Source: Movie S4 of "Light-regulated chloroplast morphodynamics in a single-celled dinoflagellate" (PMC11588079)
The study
The authors image living cells of Pyrocystis lunula, a nonmotile, crescent-shaped marine dinoflagellate about 100 µm long with a stiff cell wall, and ask how its chloroplasts behave when the light around the cell changes.

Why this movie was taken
It is one of the global stimulation experiments, in which the whole cell is lit with blue light (470 ± 50 nm, 0.6 mW/cm² in the Methods). The paper gives the start of stimulation in such an experiment as 0 min. No drug or added dye is mentioned; the only signal is chlorophyll autofluorescence (excited at 640 nm, collected at 680-740 nm), shown in a dark red to yellow colour table, brighter meaning more signal. The cell wall and other cell parts are not labelled. Spinning-disk confocal z-stacks took 11-20 s each; the frames are probably projections of these, though this is not stated. Single panel, 51 frames, printed clock 0.0 to 9.0 min, about 11 s per frame. Scale bar 40 µm.

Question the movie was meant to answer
What, if anything, happens to the shape, arrangement and position of the chloroplast material during blue light, and how fast?

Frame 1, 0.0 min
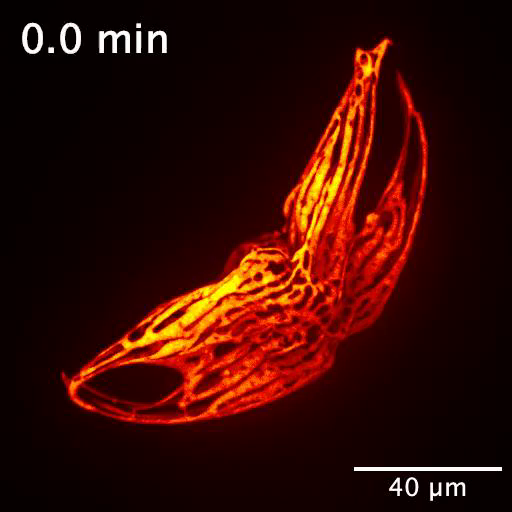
This *Pyrocystis lunula* cell is at the starting point of its blue-light response, with its chloroplast material spread through most of the crescent. Chlorophyll autofluorescence reports only the plastid. The wall, nucleus, cytoskeleton and vacuole are unlabelled, so the plastid has to move within a rigid outline we mostly infer. In other work on this species, chloroplasts spread outward by day and gather near the cell centre at night or under strong light, travelling along cytoplasmic strands that cross a large vacuole. Spreading favours light capture, while gathering makes the plastids shade one another and limits photodamage. The experiment asks whether blue light over the whole cell triggers such a rearrangement, and how quickly.

At present the plastid looks like a net of joined strands and perforated sheets. Toward both tips the strands run lengthwise with slit-like gaps, and they converge on a mesh with rounder holes at the bend. This layout would let material slide toward the middle and the gaps close, though one image cannot show whether every strand is continuous. Large chlorophyll-free spaces near both tips, bordered by thin peripheral strands, are probably vacuole. The stronger signal along the concave side probably reflects thicker or overlapping plastid. Since 0.0 min is probably light onset, I take this as the baseline, with no response yet demonstrated.

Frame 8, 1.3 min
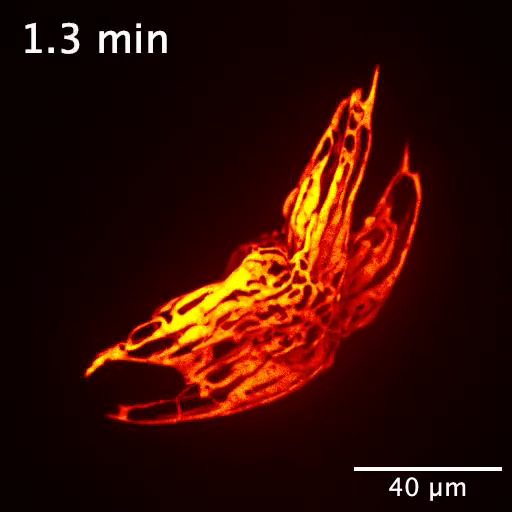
The plastid has begun withdrawing from the cell's ends toward the bend, the direction expected of a light-avoidance response. It barely moves until 0.4 min, and then its strands start one after another. In the upper arm, a thin tail on the convex side leaves first and retreats about 18 µm by 1.3 min (0.33 µm/s, briefly 0.4), whereas the arm's main tip hardly stirs before 0.7 min and covers about 8 µm. This staggered start suggests that strands are activated or released locally. The mesh at the bend hardly shifts, so material is being drawn toward a nearly fixed centre rather than the whole cell moving. Because the wall is stiff, the vacated tips are probably still cell interior.

The net deforms as it retreats: near the upper tip, slits shorten and widen into rounder holes, as expected if strands are compacted lengthwise. Chlorophyll signal rises in both arms, probably from thicker, more crowded plastid. Tapered tails on the retreating ends suggest lingering attachment or drag. At the lower tip, the loop around the presumed vacuole opens between 0.9 and 1.1 min, and its two sides withdraw separately, so a connection has parted or thinned below detection. Cytoskeletal motors probably pull the plastid inward, but none is labelled.

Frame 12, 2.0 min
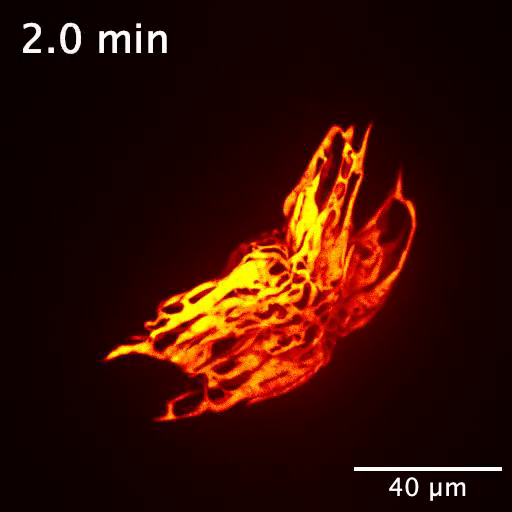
The plastid keeps withdrawing, but its strands retreat unequally and in bursts. From 1.3 to 2.0 min the main tail in the upper arm moves in about 16 µm (roughly 0.37 µm/s) and the lowest tail in the other arm about 13 µm, while neighbouring tails cover only about 7 µm. The mesh at the bend still holds its place. The two fast tails peak near 1.6 min, at about 0.4-0.5 µm/s, just as the convex-side tail that led earlier has slowed to about half its pace. Each strand is therefore probably pulled, or held back and then let go, on its own schedule. That fits local motors or local release of held strands better than one elastic tension relaxing everywhere at once, though contraction of surrounding cytoplasm is also possible.

The net shortens largely by reshaping its holes. In the lower arm, a loop bounded by a thin cross-strand shrinks from about 15 to 10 µm in length and becomes less elongated. Some links also give way: a small ring in the upper arm opens into a widening gap by 2.0 min, by breakage or by thinning below detection. The faint chlorophyll now seen inside one nearby hole may be plastid from another depth overlapping it.

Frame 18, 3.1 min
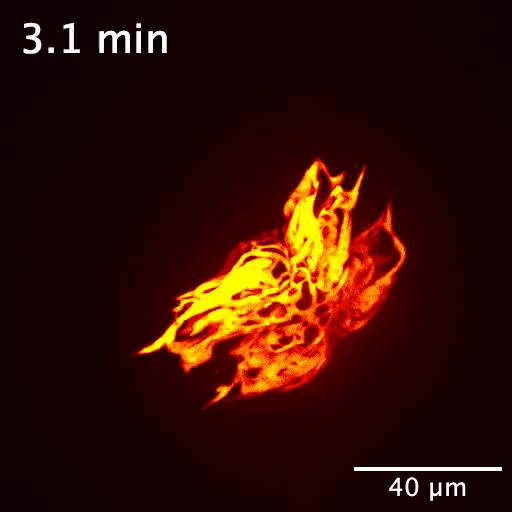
The plastid is still contracting toward the bend, but the upper arm's fastest strand has lost its lead. From 2.0 to 3.1 min that tail covers about 11.5 µm (0.18 µm/s), half its earlier speed. The lower arm's lowest tail, now the fastest, slows less and covers about 15 µm (0.23 µm/s, from 0.3). The other tails keep nearly their previous pace and cover about 9 µm (0.14 µm/s). The mesh at the bend remains the anchor. Because deceleration is strong in one strand and slight in others, crowding or a spent local pull is a better explanation than one tension fading through the whole net, although motors and relaxing tension could both contribute.

The net is folding up by losing its gaps. The lower arm's terminal loop collapses by about 2.5-2.7 min into a short, thick tail, while slits along the concave side narrow and chlorophyll signal rises, consistent with denser plastid. Meanwhile a thin bridge between two lobes of this arm parts or fades around 2.3-2.5 min, turning an enclosed hole into an open cleft. The lobes then withdraw separately, so contraction continues without that link.

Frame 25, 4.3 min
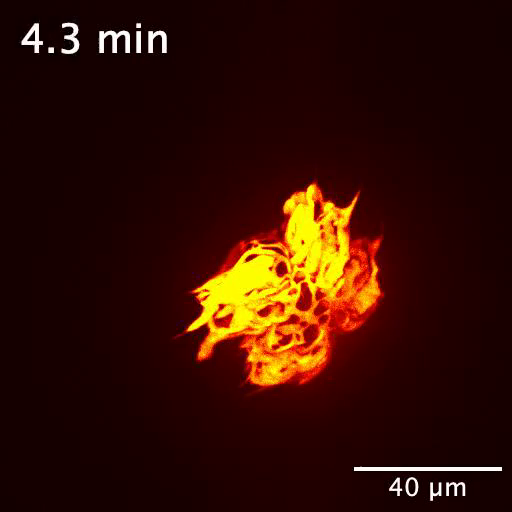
The plastid is still being drawn toward the bend, and the net is now compacting into a few thick lobes. The lower arm's leading tail advances about 14 µm (roughly 0.19 µm/s), faster than its 0.14 µm/s in the previous interval, while the upper arm's tails retreat only about 7-9 µm (0.1 µm/s). One strand speeding up while others slow points to local differences in pull or resistance, such as crowding, more than to one tension relaxing everywhere at once.

Compaction works by closing spaces in the arms. A long hole in the lower arm rounds up from about 14 to 6 µm, the same arm's lowest tail folds in against its lobe by about 4.1 min, and the loop on the upper arm's convex side collapses mostly between 3.6 and 4.1 min as its thin outer strand folds in. By contrast, the main holes at the bend stay open, and one of the largest keeps its area of about 21 µm². The centre is therefore probably held in place while its surroundings fold, perhaps around the nucleus or cytoplasm, neither of which is labelled. Because signal is near saturation in both arms, shape is now better evidence of packing than brightness.

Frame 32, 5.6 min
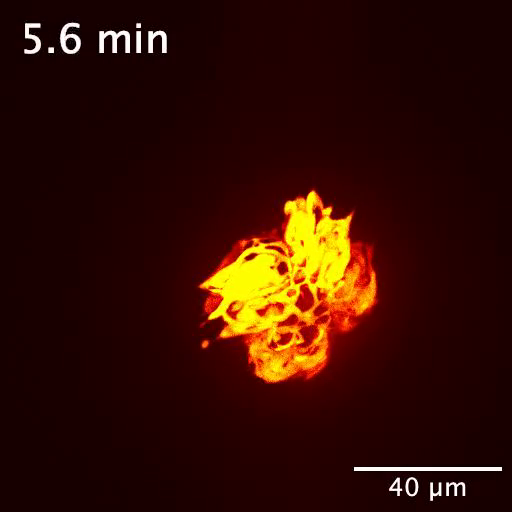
The plastid is still contracting toward the bend, but both arms have now slowed, so the response is probably nearing its limit. The lower arm's leading tail retreats about 5-7 µm (below 0.1 µm/s, half its earlier rate or less). One spike in the upper arm covers about 6 µm, while the blunt lobe beside it moves only about 2 µm. Crowding in the compacted lobes or a weakening pull could each explain this.

One tail leaves a piece behind. Its tip rounds into a knob that has stopped moving by about 4.9 min, while still joined; the tail behind it thins, and by 5.2 min the connection has parted or dropped below detection. The bead, about 2-2.5 µm wide, stays put while the main strand withdraws. Because the knob stopped before it separated, local cytoplasm or the cell edge probably holds it, and the retreating strand may have pulled itself free. Whether it is a true plastid fragment is uncertain.

The lower arm's hole shrinks from about 6 to 4 µm, yet the central mesh stays open, still behaving as the anchor.

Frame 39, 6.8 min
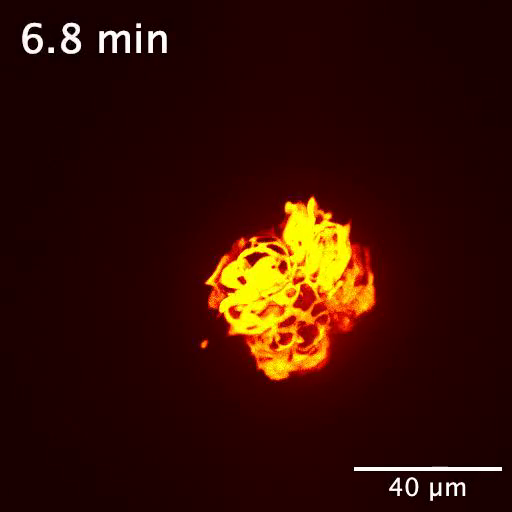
The plastid is close to its most compact state: inward travel has almost stopped, and the net is now mainly rearranging within its lobes. From 5.6 to 6.8 min most leading ends in both arms move in only about 1-4 µm (0.02-0.05 µm/s), roughly a tenth of the fastest early rates. The mesh at the bend stays open and in place.

Compaction no longer means only closing gaps. In the lower arm's dense lobe, a narrow slit beneath its arched outer strand widens progressively from about 6.1 min to roughly 6 µm across, and a second hole of 2-3 µm opens nearer the lobe's tip, while a neighbouring pointed tail rounds into a blunt loop. Strands shortened end to end may be bowing apart, or the packed plastid may be sliding away from its rim; overlap in depth could also shift. Rounded ends would fit easing traction or loss of attachment.

The detached bead still does not follow, as expected if it is anchored where it was left or no longer linked to the net; its stillness cannot tell these apart.

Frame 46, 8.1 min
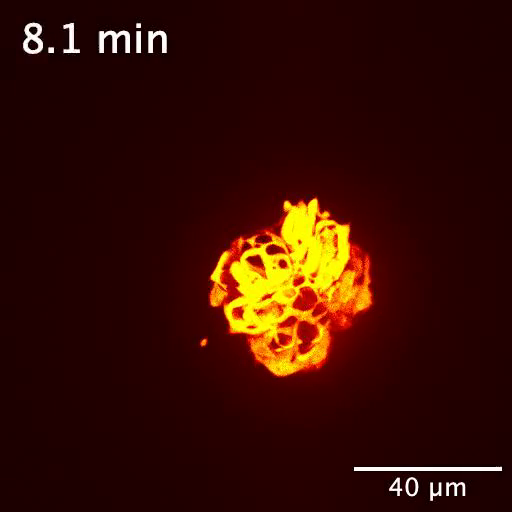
The plastid has essentially reached its compact plateau: most outer edges move only about 1 µm between 6.8 and 8.1 min, and the lower arm's leading corner about 2 µm (below 0.03 µm/s). It does not spread back, so the gathered state is at least being held.

Within that settled outline, the net keeps opening some holes and closing others. In the lower arm's dense lobe, slits just inside the rim become rounded holes separated by thick struts. The larger hole beneath the arch grows until about 7.6 min and then begins to narrow into a wedge, while the small hole that had recently opened near the lobe's tip closes again. A gap also opens between the lobe's body and its outer strand. That favours packed plastid drawing away from its rim over bowing alone, though strands sliding apart in depth remain possible. In the central mesh, thin bars fade or merge, so one hole takes in neighbouring slits while the main holes persist. Strands probably bundle or slide past one another as traction falls, with residual tension rounding the openings.

The detached bead remains where it was left.

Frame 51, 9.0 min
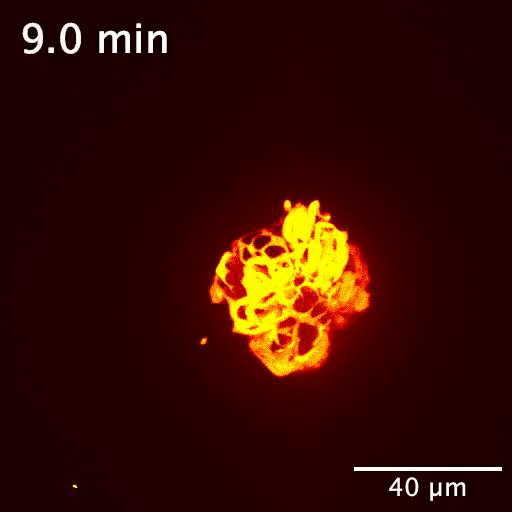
The plastid holds its gathered state to the end of the movie, with most outer edges moving about 1 µm or less while its strands keep shifting inside. In the lower arm's dense lobe, the wedge-shaped hole narrows to a small slit, and the 2-3 µm hole beside it, which had lasted since the start of the movie, largely fills in, mostly between 8.3 and 8.6 min. Meanwhile the holes just inside the rim enlarge and the gap between the lobe's body and its outer strand widens to roughly 5 µm. Holes opening at the rim as others close behind them strengthens the case for packed plastid sliding inward from its rim, although overlap in depth could also fill the holes. A settled outline therefore does not mean a fixed net.

The central mesh and the detached bead stay in place. In this cell, then, about 90% of the gathering is done within 5 min and nearly all within 7 min, through folding of a deformable network around a fixed centre. That probably increases self-shading, but neither photoprotection nor reversibility is tested here.

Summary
*Pyrocystis lunula* gathers its light-harvesting plastid by folding a deformable net toward the middle of a cell whose stiff wall, though unlabelled here, should keep its shape; brightfield companion movies show the outline holding while the plastid withdraws. At 0.0 min chlorophyll signal extends about 130 µm along the crescent, as lengthwise strands in both arms and a perforated mesh at the bend. After a lag of about 0.4 min the strands retreat from both tips, each with its own start and peak; the fastest briefly reach 0.4-0.5 µm/s before 2.0 min, while one strand in the lower arm speeds up only after 3.1 min. The plastid's span falls to about 98 µm by 2.0 min, 63 µm by 4.3 min and 51 µm by 6.8 min, then hardly changes through 9.0 min. The arms compact as slits shorten, round up or close and some links part, while the mesh at the bend shifts by less than about 1 µm, like an anchor. Unequal speeds and timing between strands suggest local pull, release or resistance. Cytoskeletal motors, contracting cytoplasm and released tension all remain possible. Gathering probably increases self-shading, which would limit light damage.

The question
The movie answers clearly for shape, arrangement and position in this cell, but only partly for cause. Under blue light the chloroplast material leaves both arms and gathers at the bend, its span falling by about 60%. An extended net (0.0 min) becomes shorter and wider-holed (2.0 min), then a few thick lobes (4.3 min) and a rounded cluster (6.8 and 9.0 min). Half of the shortening is done by about 2.5 min, 90% by 5 min and nearly all by 7 min. Without a dark control or a pre-light period, this movie alone cannot prove that blue light is the trigger, and it does not show recovery. Companion movies support the link: two other blue-light recordings gather on a similar time scale, and in one of them the plastid spreads back over about an hour or more once blue light is replaced by red.

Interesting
1. The centre keeps its main openings while the arms close theirs. Holes at the bend persist, and one grows from about 21 to 27 µm² after 4.3 min. The nucleus or dense cytoplasm may hold this region open. I am fairly sure of the pattern, though depth overlap could hide or mimic holes, but unsure of the cause. Label nucleus, cytoplasm and vacuole, and track holes in 3D.

2. A bead of about 2-2.5 µm separates around 5 min and stays behind to 9.0 min. It had already stopped while still joined to its strand, so a local anchor is as likely as loss of the link. One bead makes this suggestive only, and a link below detection is possible. Cut strands by laser and compare the severed piece with its stump; a membrane label would test whether it is a plastid fragment.

3. Inward travel stops, yet inner strands keep shifting from 6.8 to 9.0 min, with holes opening at the rim of one lobe while others close behind them. The plateau may be an active balance rather than a jammed state. My confidence is moderate. Add actin or microtubule inhibitors at the plateau, and test whether the same shifting continues when the light is switched off.

